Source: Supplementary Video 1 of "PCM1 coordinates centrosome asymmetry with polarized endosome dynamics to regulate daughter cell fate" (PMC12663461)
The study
The authors film radial glia progenitors (RGPs), the neural stem cells of the embryonic zebrafish forebrain, as they divide. They test what the pericentriolar material protein Pcm1 does in these divisions, and how it relates to endosomes carrying the Notch ligand Delta D (Dld).

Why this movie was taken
It is one of three example recordings of Pcm1 in a living, dividing RGP, at about 24 hours post fertilization. No gene is knocked down or mutated. Pcm1-GFP (green) comes from mRNA injected into one blastomere at the 16-cell stage, giving sparse labelling. Magenta is endogenous Dld taken up by cells, labelled by anti-Dld antibody injected into the brain ventricle. Myr-TdTomato marks the membrane; the legend calls it red, but it looks blue in the frames. Single panel, opening with a text card; basal is up, posterior right. Each frame is a maximum projection of 8 planes 1 µm apart, taken every 30 s; the printed clock ends at 18 min. Scale bar 10 µm.

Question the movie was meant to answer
Where are Pcm1-GFP and internalized Dld in a dividing RGP, how do they move over time, and how are they placed relative to each other and to the cell's axes?

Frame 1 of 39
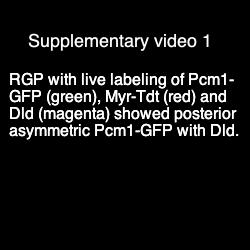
Radial glia progenitors are the neural stem cells of the embryonic forebrain. They stretch from an apical surface at the brain ventricle to the basal side and usually round up to divide at or near the ventricle. In an asymmetric division, one daughter can remain a progenitor while its sister moves toward a neuronal fate, and Notch signalling helps set that difference. Delta D, a Notch ligand, is taken up from the cell surface into endosomes. Earlier zebrafish work found that these endosomes travel by dynein and Par-3-dependent transport and go preferentially to the posterior, higher-Notch daughter.

Pcm1 is best known as the scaffold of centriolar satellites, granules that move along microtubules around the centrosome and in many cell types disperse during mitosis. The movie asks whether Pcm1 is also unequally placed in a dividing progenitor, and whether it accompanies internalized Dld. The anti-Dld antibody reports ligand taken up from the surface, Myr-TdTomato outlines the cell, and Pcm1-GFP comes from injected mRNA, so its amount may exceed the natural level.

No cell is visible yet, so its mitotic stage is unknown. The opening card claims posterior Pcm1-GFP with Dld, a conclusion the coming frames must support.

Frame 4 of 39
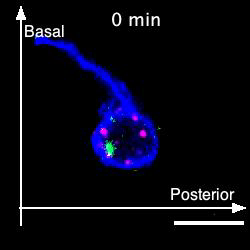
The progenitor has rounded its cell body to about 9 µm across while keeping a thin basal process, as radial glia do around mitosis. It is probably entering or already in division, but without a DNA or spindle marker the stage stays open.

Most of the Pcm1-GFP sits in one compact cluster on the anterior, apical side of the cell, with only faint specks nearer the basal process. Such a focus fits satellite material gathered by microtubules around a centrosome, though no centrosome is labelled. Internalized Dld is instead spread over several separate endosomes, both anterior and posterior, mostly near the cell periphery. One Dld signal overlaps the apical edge of the Pcm1 cluster, but in a projection they could lie at different depths.

So the posterior Pcm1–Dld arrangement announced by the card does not exist yet. If it arises, Pcm1 must relocate or reassemble across the cell, and the dispersed Dld must be gathered or sorted.

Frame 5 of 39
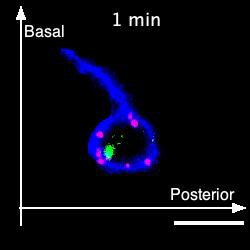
The progenitor keeps its Pcm1 store in place while its Dld endosomes rearrange around it. The Pcm1-GFP cluster remains compact on the anterior, apical side, which suggests a stable anchor, probably microtubules focused at a centrosome. A few faint specks now lie between it and the cell centre; they could be granules moving to or from the cluster, but one frame cannot give their direction.

Dld endosomes now all lie near the cortex: a pair at the base of the basal process, three along the anterior side, and two apically, one of them posterior. The bright endosome that sat inside the posterior half is no longer there; it may be one of the pair near the process. A shift of about 2 µm within 30 s would fit motor-driven transport, though individual endosomes cannot be matched with confidence. The earlier Dld overlap with Pcm1 has largely gone, with endosomes now beside the cluster, so it was probably a chance or brief contact. Neither component yet favours the posterior side.

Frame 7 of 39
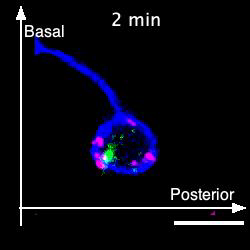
The progenitor still holds most of its Pcm1 on the anterior, apical side, but the edge of that store is loosening. The compact cluster now has a ragged fringe extending basally, and more Pcm1-GFP specks lie in the cytoplasm, some near the apical cortex. This could be an early release of granules as the microtubule array is rebuilt for mitosis, or granules still arriving. Background speckle inside the cell also rose, so the faintest specks are doubtful.

Dld endosomes crowd along the anterior cortex beside the cluster, and one again overlaps its outer edge, as it did half a minute earlier. My view that this contact was chance or brief is therefore weaker: it recurs, perhaps because both use microtubules converging there, though depth overlap remains possible. Other endosomes stay near the basal process and the posterior, apical cortex, where the signal dimmed and recovered, probably by moving in depth. Neither Pcm1 nor Dld is posteriorly enriched yet, and the cell remains round and undivided.

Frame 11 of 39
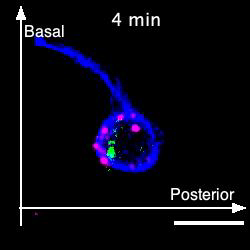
The progenitor is drawing its Pcm1 store out along the anterior side. The fringe first lengthened basally, then thinned into a separate small patch and a broken row of specks reaching toward the basal process. The main cluster stays anterior. Such a file of granules suggests traffic along microtubules, although its net direction is unclear and partial satellite disassembly before mitosis could look similar. The few posterior specks are no brighter than the flicker, so Pcm1 has not crossed the cell.

Dld endosomes are more mobile. One bright endosome, probably the same one throughout the last minute, left the posterior cytoplasm and moved about 3 µm basally, a net speed that motor transport with pauses could produce. The posterior, apical cortex has meanwhile lost most of its Dld signal, while several endosomes still line the anterior cortex. Dld overlapped the Pcm1 streak again midway but has since separated, which favours repeated brief encounters over stable attachment. The cell remains undivided, with no posterior bias in either component.

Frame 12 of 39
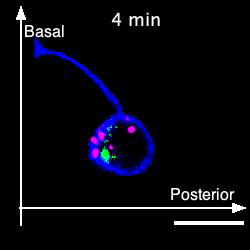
The progenitor keeps its Pcm1 store anchored on the anterior side while granules around it regroup. The small patch just basal to the cluster is no longer separate, and the cluster looks slightly fuller, so the patch probably rejoined it. This argues against simple one-way dispersal and fits exchange along microtubules. The broken file of Pcm1-GFP granules still reaches toward the basal process, and a short new spur points from the cluster into the cytoplasm. The posterior specks have gone, supporting their reading as flicker.

A small Dld endosome now lies about 1 µm from the cluster, on its inner side. It may have arrived from the cortex or from another depth. The large basal endosome has barely moved relative to the cell, which itself shifted slightly anteriorly, so its earlier run has paused. Dld is still concentrated along the anterior cortex, and the faint apical endosomes have dropped out. The cell remains undivided, without posterior enrichment of either component.

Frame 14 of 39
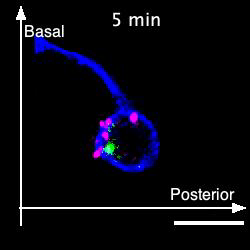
The progenitor keeps its main Pcm1 store anchored on the anterior side: as the cell body shifts slightly posteriorly, the cluster moves with it, as expected if it is tethered to an internal structure such as a centrosome. The file of Pcm1-GFP granules toward the basal process shrinks to a short remnant; its material may have rejoined the cluster, dispersed or left the imaged depth.

The large basal Dld endosome probably resumed its run, covering roughly 1.5 µm within 30 s before stopping at the cortex beside the basal process. A faint endosome was already there, so the two may have met or fused, or simply overlap in projection. Other endosomes gather along the anterior cortex, some beside the Pcm1 remnant and an elongated one reaching the main cluster's edge, consistent with shared microtubule tracks. Dld signals at the posterior and apical cortex appeared only briefly, probably by changing depth, so they give no evidence of posterior sorting. The cell remains undivided.

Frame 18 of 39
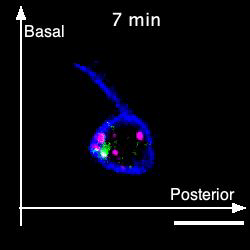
The progenitor briefly spreads its Pcm1 store and then regathers it: the cluster extends as a loose band along the anterior side, then contracts within 30 s. This reversibility fits granules exchanging along microtubules around a persistent anchor better than mitotic dissolution. Faint Pcm1-GFP specks now persist in the posterior half for about a minute, so dismissing all posterior signal as flicker no longer holds. They may be a small second pool, but their source is unseen and most Pcm1 remains anterior.

The large Dld endosome, if it is the same one, moved inward, back to the basal cortex, then toward the posterior cortex. This back-and-forth suggests alternating motor pulls or track switching, and shows its earlier cortical stop was temporary. Another endosome settles on the cluster's inner side, while Dld, Pcm1 and membrane overlap at the cluster's apical edge, perhaps only in projection. Other Dld stays anterior, so sorting is not evident. The basal process varies in visible length, probably by leaving the imaged depth. The cell remains undivided.

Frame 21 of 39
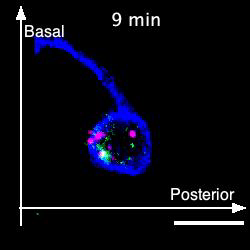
The progenitor is probably building a small second Pcm1 pool in its posterior half. A compact Pcm1-GFP focus, brighter than the earlier faint specks, now sits about 4 µm from the anterior cluster, with a weaker speck apical to it. The cluster still holds most of the Pcm1 but has become looser and more diffuse, so granules could be moving across the cell. No crossing is visible, however, and local assembly or a second centrosome coming into depth could give the same result.

Posterior Dld moves quickly around this focus. One endosome first lies at the basal, posterior cortex; 30 s later there are two, one beside the process base and one next to posterior Pcm1 specks; then one remains, about 1.5 µm basal to the focus. Splitting, fusion or depth changes could explain this, so I cannot follow one endosome throughout. Several Dld endosomes stay along the anterior cortex, and Dld again overlaps the cluster's core. Both components now occupy both halves, but neither is clearly biased posteriorly, and the cell is undivided.

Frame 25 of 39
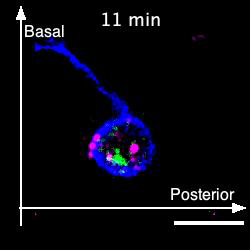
The progenitor is shifting its main Pcm1 store out of the anterior side toward the apical midline. The cluster loosens into a band along the apical, anterior cytoplasm, then condenses about 2 µm more posteriorly relative to the cell, into a compact mass just anterior to the midline. Either its anchor moves or granules leave it; the loose intermediate favours granules moving along microtubules and regathering. A spindle pole drifting to the midline is less likely: in a centrin-labelled control progenitor from the same study, the two centrosomes stay at opposite poles, about 7 µm apart, before the furrow forms.

The proposed second posterior Pcm1 pool has not grown. The bright posterior Dld endosome moves roughly 1.5 µm apically to where that focus lay; Pcm1 specks overlap it briefly, then mostly vanish, so they may have met, dispersed or changed depth. Fainter Dld signals now recur near the posterior, apical cortex, while three endosomes remain along the anterior cortex, some possibly in a neighbour. Another touches the cluster's anterior edge. The cell is still undivided, and neither component is clearly posterior yet.

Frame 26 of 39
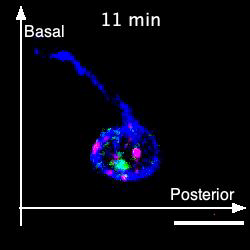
The progenitor is probably changing shape as it approaches or starts dividing: its body begins to widen along the anteroposterior axis, from about 9 to 9.5 µm, and to shorten along the apicobasal axis, from about 9 to 8.5 µm. Early anaphase elongation would do this, but so would tilting or neighbour pressure, and no cleavage furrow is clear. Membrane thickens at the process base and reaches inward, which could be the process overlying the cell or the first ingression.

The Pcm1 cluster keeps its new place just anterior to the midline, moving with the cell, so its earlier shift is holding. Membrane label now overlaps its core, perhaps from vesicles gathered there or from projection. Fainter Pcm1 specks lie along the anterior, basal cortex.

The large Dld endosome stays just posterior to the midline, still nearly 3 µm from the cluster. The Dld at the cluster's anterior edge has gone, possibly to the apical cortex or the cluster's basal side, so that contact was again brief. Pcm1 is still not posterior.

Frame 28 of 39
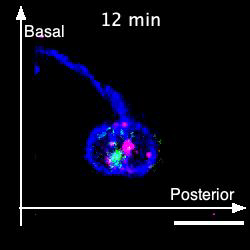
The progenitor is probably starting cytokinesis, and is drawing Dld toward its centre. Membrane builds up at the middle of the cell at its basal and apical ends, while the middle of the apicobasal axis is still open, and an apical curve indents just posterior to Pcm1; this looks like furrow ingression from both sides, although in a projection overlying membrane could add to it. The cell keeps lengthening, to about 10 by 8 µm.

The large endosome just posterior to the midline becomes lobed, then larger, so smaller endosomes have probably gathered or fused there, although overlap in depth could look similar. It now lies about 2.2 µm from the Pcm1 cluster, centre to centre, and their edges nearly touch. Meanwhile the anterior cortex loses most of its Dld and a separate endosome appears at the posterior cortex, then sits slightly inward. This is the first hint of a posterior Dld bias, but no endosome was seen crossing.

Pcm1 does not follow: its cluster stays slightly anterior to the midline, rounder and more dispersed at its edge. Sorting of the two is therefore not simultaneous.

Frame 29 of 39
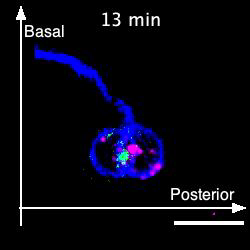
The progenitor is in cytokinesis: within 30 s, membrane signal rises across the middle of the cell, so a band now spans it from the base of the process to the apical side, separating two darker compartments of similar size. The basal and apical ingressions have probably met or nearly met. The band is about 2 µm thick, so it may be a tilted cleavage plane with membrane vesicles gathered along it. Whether the daughters are sealed apart cannot be judged in projection.

The Pcm1 cluster is more compact and lies within this band, about 0.5 µm anterior to the midline, so its inheritance is still undecided. The large Dld endosome, now stretched posteriorly, lies on the posterior side of the band, almost touching Pcm1. A second Dld patch appears at the posterior, apical cortex, while one clear endosome remains at the anterior, basal cortex. The posterior Dld bias is therefore strengthening before any clear Pcm1 bias, although the new patch's origin is unseen.

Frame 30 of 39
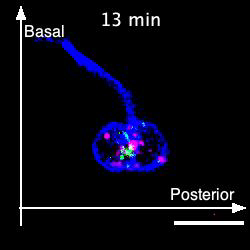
The progenitor brings its main Dld endosome and its Pcm1 store into contact at the presumed division plane. Their centres close from about 1.9 to 1.3 µm, and their edges now overlap. Both may be using microtubules that converge there, such as the central spindle, though overlap in depth is possible. Pcm1 is looser and still slightly anterior to the midline, with a short file of granules running basally along the membrane band.

The Dld endosome is smaller, with several Dld spots nearby, so part of it may have split off or changed depth. Dld reappears at the anterior, apical side, while the posterior cortical patch shrinks. The posterior bias I called strengthening is therefore weaker, and sorting looks unfinished.

Rounded shoulders flank the process base, supporting cytokinesis, but the band is patchy and the daughters may still be connected. The basal process is continuous again, so its earlier gap was probably a depth effect, and it still meets the cell near the midline.

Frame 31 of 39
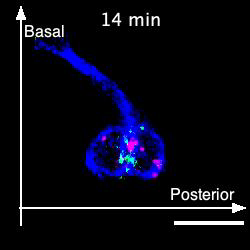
The progenitor is further into cytokinesis, and its contents are regrouping around the presumed division plane. The membrane band now runs more continuously from the process base to the apical side, between two cleared compartments, although a remaining connection between the daughters cannot be excluded.

Pcm1 loosens into a ragged, lobed band of granules straddling this plane, so either daughter could still inherit it. Other granules extend basally along the band, and one near the posterior shoulder persists. They may follow remnant central-spindle microtubules.

The main Dld endosome parts from Pcm1, their centres widening from about 1.3 to 2 µm, so this contact too was brief rather than stable attachment. A small endosome just posterior to it may have split off. Dld at the anterior, apical side disappears, leaving one small, clear anterior endosome, while two patches now lie at the posterior, apical cortex. The posterior Dld bias therefore returns, still ahead of any clear Pcm1 bias, though depth changes could contribute.

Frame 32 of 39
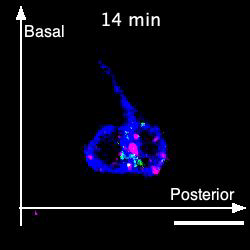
The progenitor is beginning to let Pcm1 spread into its posterior side as cytokinesis continues. Part of the ragged Pcm1 band now reaches into the apical cytoplasm of the posterior compartment, while another part stays at the anterior edge of the membrane band. The overall centre of Pcm1 moves roughly half a micrometre posteriorly, a first hint of bias that must persist to count. Granules moving along midzone microtubules could produce this, as could a change in depth. The granule at the posterior shoulder persists.

Three Dld endosomes now lie along the posterior cortex against one clear anterior one, so the posterior Dld bias holds. The main Dld endosome stays in the band but moves apically, closing on Pcm1 again, and a small Dld spot overlaps Pcm1 and membrane near the band's apical end.

The cell is now nearly 12 µm long, consistent with daughters separating. The shorter, thinner basal process is probably leaving the imaged depth.

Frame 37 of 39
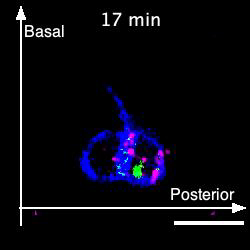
The progenitor is now two daughters in one outline, and its Pcm1 store has gone to the posterior one. The ragged band condenses within about 30 s into a compact mass in that daughter's apical cytoplasm, about 2 µm from the interface, and stays there for two minutes. Last note's hint of bias was therefore real. Satellites may be regathering as mitosis ends, but the centrosome is an uncertain anchor: in a centrin-labelled control progenitor from the same study, each daughter's centrosome lies about 5 µm from the interface after furrowing, well beyond this mass. The anterior daughter shows no comparable focus, although one could lie outside the imaged depth. Fine Pcm1 specks remain along the interface.

The large Dld endosome persists for about a minute, then gives way to several smaller ones along the interface and near Pcm1, so it was probably a reversible cluster rather than a fused body. Dld also builds up at the posterior cortex, where small Pcm1 specks lie among the endosomes, while the anterior daughter keeps only a few small Dld signals and its far cortex has no such specks. Both components now favour the posterior daughter. Most Dld sits apart from the main Pcm1 mass, suggesting shared inheritance more than stable attachment, though the cortical specks could be a smaller pool that does keep contact. Membrane notches mark the interface, but final separation cannot be judged.

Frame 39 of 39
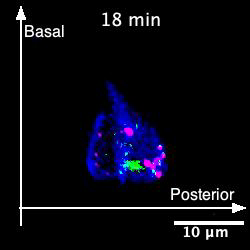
The posterior daughter ends the movie with nearly all the detectable Pcm1 and most of the internalized Dld, and the two now adjoin. In the last 30 s its Pcm1 mass stretches along the anteroposterior axis, from near the interface to a chain of Dld endosomes reaching the posterior cortex. Their edges touch with little overlap, while a few small Pcm1 specks lie within the chain's cortical end. Shared microtubules or a tether could bring them together, so the separation I stressed in the last note was not lasting. One large Dld endosome stays at the basal end of the interface, and the anterior daughter keeps only a few faint ones.

The pair narrows slightly and grows about 2 µm taller, as cells might when rounding ends, but membrane haze filling the posterior daughter suggests tilt or a depth change. The broadened basal process appears to merge mainly with that daughter; inheritance is unproven.

The card's posterior arrangement is therefore supported in this one cell, with Pcm1 relocating late from the anterior side. Causation and daughter fate remain untested here.

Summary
Radial glia progenitors can divide into unlike daughters, using Notch signalling and the sorting of endosomes that carry its ligand Dld. This progenitor began rounded, with its basal process retained. Until about 10 min, most Pcm1 formed an anterior cluster that loosened and regathered, as expected of granules exchanging along microtubules around an anchor, perhaps a centrosome. Dld endosomes lay in both halves, many along the anterior cortex, and moved back and forth.

By 11 min on the printed clock Pcm1 had shifted to just anterior to the midline, and the cell began to elongate. Membrane gathered at both ends of the division plane at about 12 min and spanned the cell by 13 min. Dld collected near this plane, and a posterior bias emerged unsteadily from about 12 min. Pcm1 straddled the plane and began entering the posterior side at about 14 min, then condensed there by 15 min. At 18 min the posterior daughter held nearly all visible Pcm1 and most Dld. Final separation and daughter fates were not shown.

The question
The movie answers this partly. It clearly shows Pcm1 anterior at first (frames 4–21), near the midline and then at the division plane (25–31), and in the posterior daughter's apical cytoplasm at the end (37–39). Dld changes from scattered, often anterior endosomes (frame 11) to mainly posterior ones (37–39). The main Pcm1 mass meets Dld repeatedly but briefly, as in frame 30, and finishes beside it with little overlap in frame 39; small Pcm1 specks lie among Dld endosomes at the posterior cortex from about 15 min. They therefore share a destination more clearly than a carrier. Projection hides depth, individual endosomes cannot be followed with certainty, and one cell expressing injected Pcm1-GFP establishes neither frequency nor causation. The study's two sibling recordings differ: in one, Pcm1 and most Dld end on the anterior side, and in the other both are spread over the two daughters, so the posterior direction is not a fixed rule.

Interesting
1. Pcm1 stays clustered until division, then changes sides within minutes. Satellites usually disappear in mitosis (PMC8650133), so some progenitors may retain a clustered pool, although overexpression could contribute and one sibling recording shows scattered granules instead. A centrosome is unlikely to have carried it across: in a centrin-labelled control from the same study, the two centrosomes stay at opposite poles, and after furrowing each lies about 5 µm from the interface, against about 2 µm for this Pcm1 mass. I am confident of the relocation, not its mechanism. Tagging endogenous Pcm1 alongside centrosome and microtubule markers, with photoconversion, would separate transport from reassembly.

2. Dld's posterior bias appears about 2 min before Pcm1's. Pcm1 crossing may therefore not be needed to start Dld sorting, though a small posterior Pcm1 pool could act earlier. In zebrafish spinal cord, Sara endosomes gather on an asymmetric central spindle before dispatch (PMC11006876); Dld collecting at the division plane fits such a step. Confidence is low to moderate, because the bias fluctuates. Volumetric imaging of many cells, with Pcm1 loss and timed dynein inhibition, would test the order.

3. The basal process persists through division, meets the cell near the cleavage plane, and finally appears to merge mainly with the posterior daughter. It might be inherited with Pcm1 and Dld, or split. Confidence is low because of tilt and depth. Longer volumetric imaging with fate markers would decide.

